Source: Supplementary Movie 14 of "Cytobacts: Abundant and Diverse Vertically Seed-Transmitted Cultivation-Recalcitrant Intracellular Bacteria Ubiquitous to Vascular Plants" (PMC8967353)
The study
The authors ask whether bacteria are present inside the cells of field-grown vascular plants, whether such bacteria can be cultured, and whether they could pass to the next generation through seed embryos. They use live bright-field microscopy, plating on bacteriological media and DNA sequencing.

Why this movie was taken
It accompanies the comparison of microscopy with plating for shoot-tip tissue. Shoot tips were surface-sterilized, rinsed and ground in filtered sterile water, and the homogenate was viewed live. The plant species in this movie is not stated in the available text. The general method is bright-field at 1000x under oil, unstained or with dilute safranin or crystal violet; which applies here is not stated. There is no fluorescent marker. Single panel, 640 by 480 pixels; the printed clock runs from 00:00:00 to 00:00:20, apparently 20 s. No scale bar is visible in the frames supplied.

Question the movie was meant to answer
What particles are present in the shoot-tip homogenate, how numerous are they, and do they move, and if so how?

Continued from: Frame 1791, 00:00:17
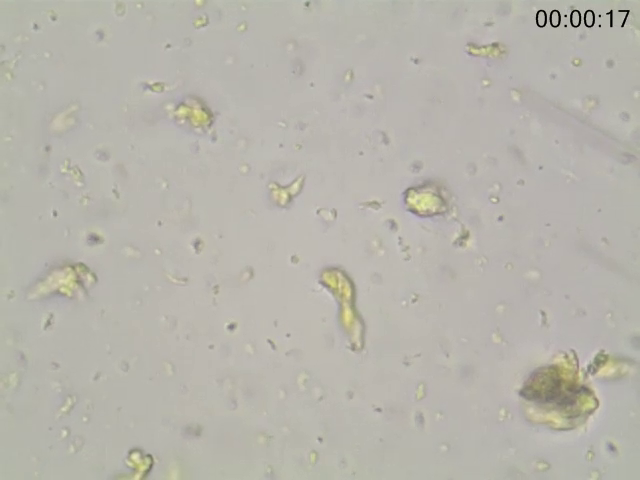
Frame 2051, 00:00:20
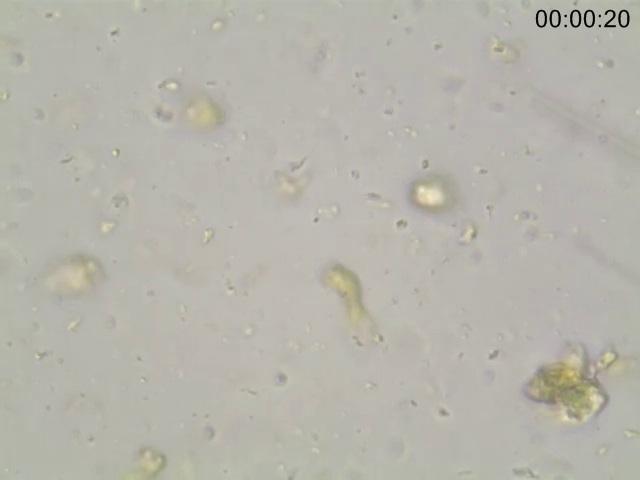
The homogenate rests in place while the focus continues back toward the level of about 11 to 12 s, overshoots slightly near 19 s and partly returns, leaving loose particles to jitter beside nearly still debris. Beside the lower part of the clump, two small particles close their gap by about two particle widths in 0.8 s, one doing most of the moving, and then the gap reopens by about one width. This is among the larger displacements, but a short, unsteady approach that stalls still fits Brownian motion with weak drift better than swimming. A dark, irregular particle above the clump shifts along with it, so that small movement is shared.

The clump resolves into overlapping pigmented lobes, supporting aggregated plastid material. The grainy aggregate loses its sharp outline and becomes a bright blur, so that rim was a focus effect. Its thread is out of focus here, so its disappearance is no evidence against a strand; the granule cluster keeps its place beside the aggregate, as tethered or heavy, settled material would.

Overall, small particles are abundant at several depths and move by passive transport and Brownian agitation. I saw no sustained swimming, but non-motile bacteria remain possible; telling them from organelle fragments requires culture, sequencing or a specific label.

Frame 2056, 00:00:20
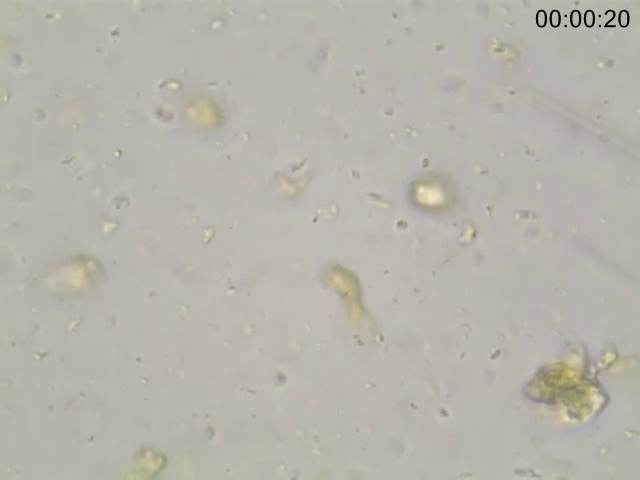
The shoot-tip homogenate barely changes over this final twentieth of a second: the plant aggregates hold their places, while small particles shift by well under their own width. Random thermal motion is enough to explain this. In so short a time any weak flow past the settled debris would move a particle less than Brownian agitation does, so a common direction among a few neighbours carries no weight.

The two small particles at the narrow end of the lobed fragment stay beside it, compatible with attachment or slow motion. No particle makes a directed run, but so brief a view could not exclude swimming. The evidence therefore still supports abundant, passively moving particles, without showing which are bacteria or whether any came from inside plant cells.

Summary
Grinding has released shoot-tip cell contents into water, mixing pigmented plastid material, probable wall fragments and abundant small particles; any resident bacteria would be among them. At 0 s the small particles already appear as dots, pairs and short elongated forms. Until about 10 s, the homogenate crosses the view in bursts separated by rests. Large and small bodies at different depths travel almost together, so stage movement explains most of this, with weak liquid flow probably added, because small particles drift slightly farther than debris during most rests. In the rests, small particles shift and turn while larger debris barely moves, and their mean squared displacement grows almost in proportion to time, as Brownian agitation predicts. At 9 s a slender rod swings through a wide angle with hardly any travel. From about 10 s the focus moves through the suspension, revealing layered plant aggregates and particles at several depths. Soon after 15 s it turns back through the same layers, reaching about the 11 to 12 s level by 19 s. Particles change contrast and apparent shape without travelling, so these changes are not growth or division. No sustained swimming is seen.

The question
The movie answers this partly. The particles are numerous: well over a hundred in the first view, and abundant at 3, 7, 10 and 20 s, although density varies and one focal plane undercounts them. They include dots, pairs, short rods, clusters and chain-like groups, alongside larger plant debris. They do move, by shared transport and by Brownian jitter or rotation. No particle tracked during the rests made a sustained directed run, but transport and focus changes could hide weak or brief swimming. The movie does not identify the particles: non-motile bacteria and organelle fragments would move alike. Earlier work on banana reported Brownian-like motion of particles up to about 1 µm inside shoot-tip cells and of cultured endophytes, with intact plastids and mitochondria larger (PMC4038436), but grinding can produce fragments of any size. Neither bacterial identity nor intracellular origin is shown.

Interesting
First, some particles seem held by plant debris. Three dark particles kept their arrangement around a pale yellow probable plastid near 7 s, while a loose neighbour shifted. A granule cluster also stayed beside a grainy aggregate from about 12 to 20 s, with a faint thread next to it on both focus passes. They may adhere or share membrane or mucilage. Confidence is low for the three particles and moderate for the cluster, although heavy, settled material would also stay put; longer stationary recordings, gentle washing and membrane and DNA dyes would test this.

Second, the rod at 9 s rotated without advancing, and two straight-sided rods near a needle, seen from about 13 to 16 s, tilted independently with little travel. They could be non-motile bacteria, wall slivers or crystals. Confidence that any is bacterial is low; polarized light would detect birefringent crystals or walls, and bacterial 16S rRNA probes with controls against organelle binding would test bacterial identity.

Third, pigmented material occurs largely as irregular, lobed clumps, clearest at 20 s. Grinding and water may have ruptured plastids, adding fragments to the small-particle count. Confidence in this is moderate; compare particle counts and chlorophyll fluorescence after grinding in water and in isotonic buffer.

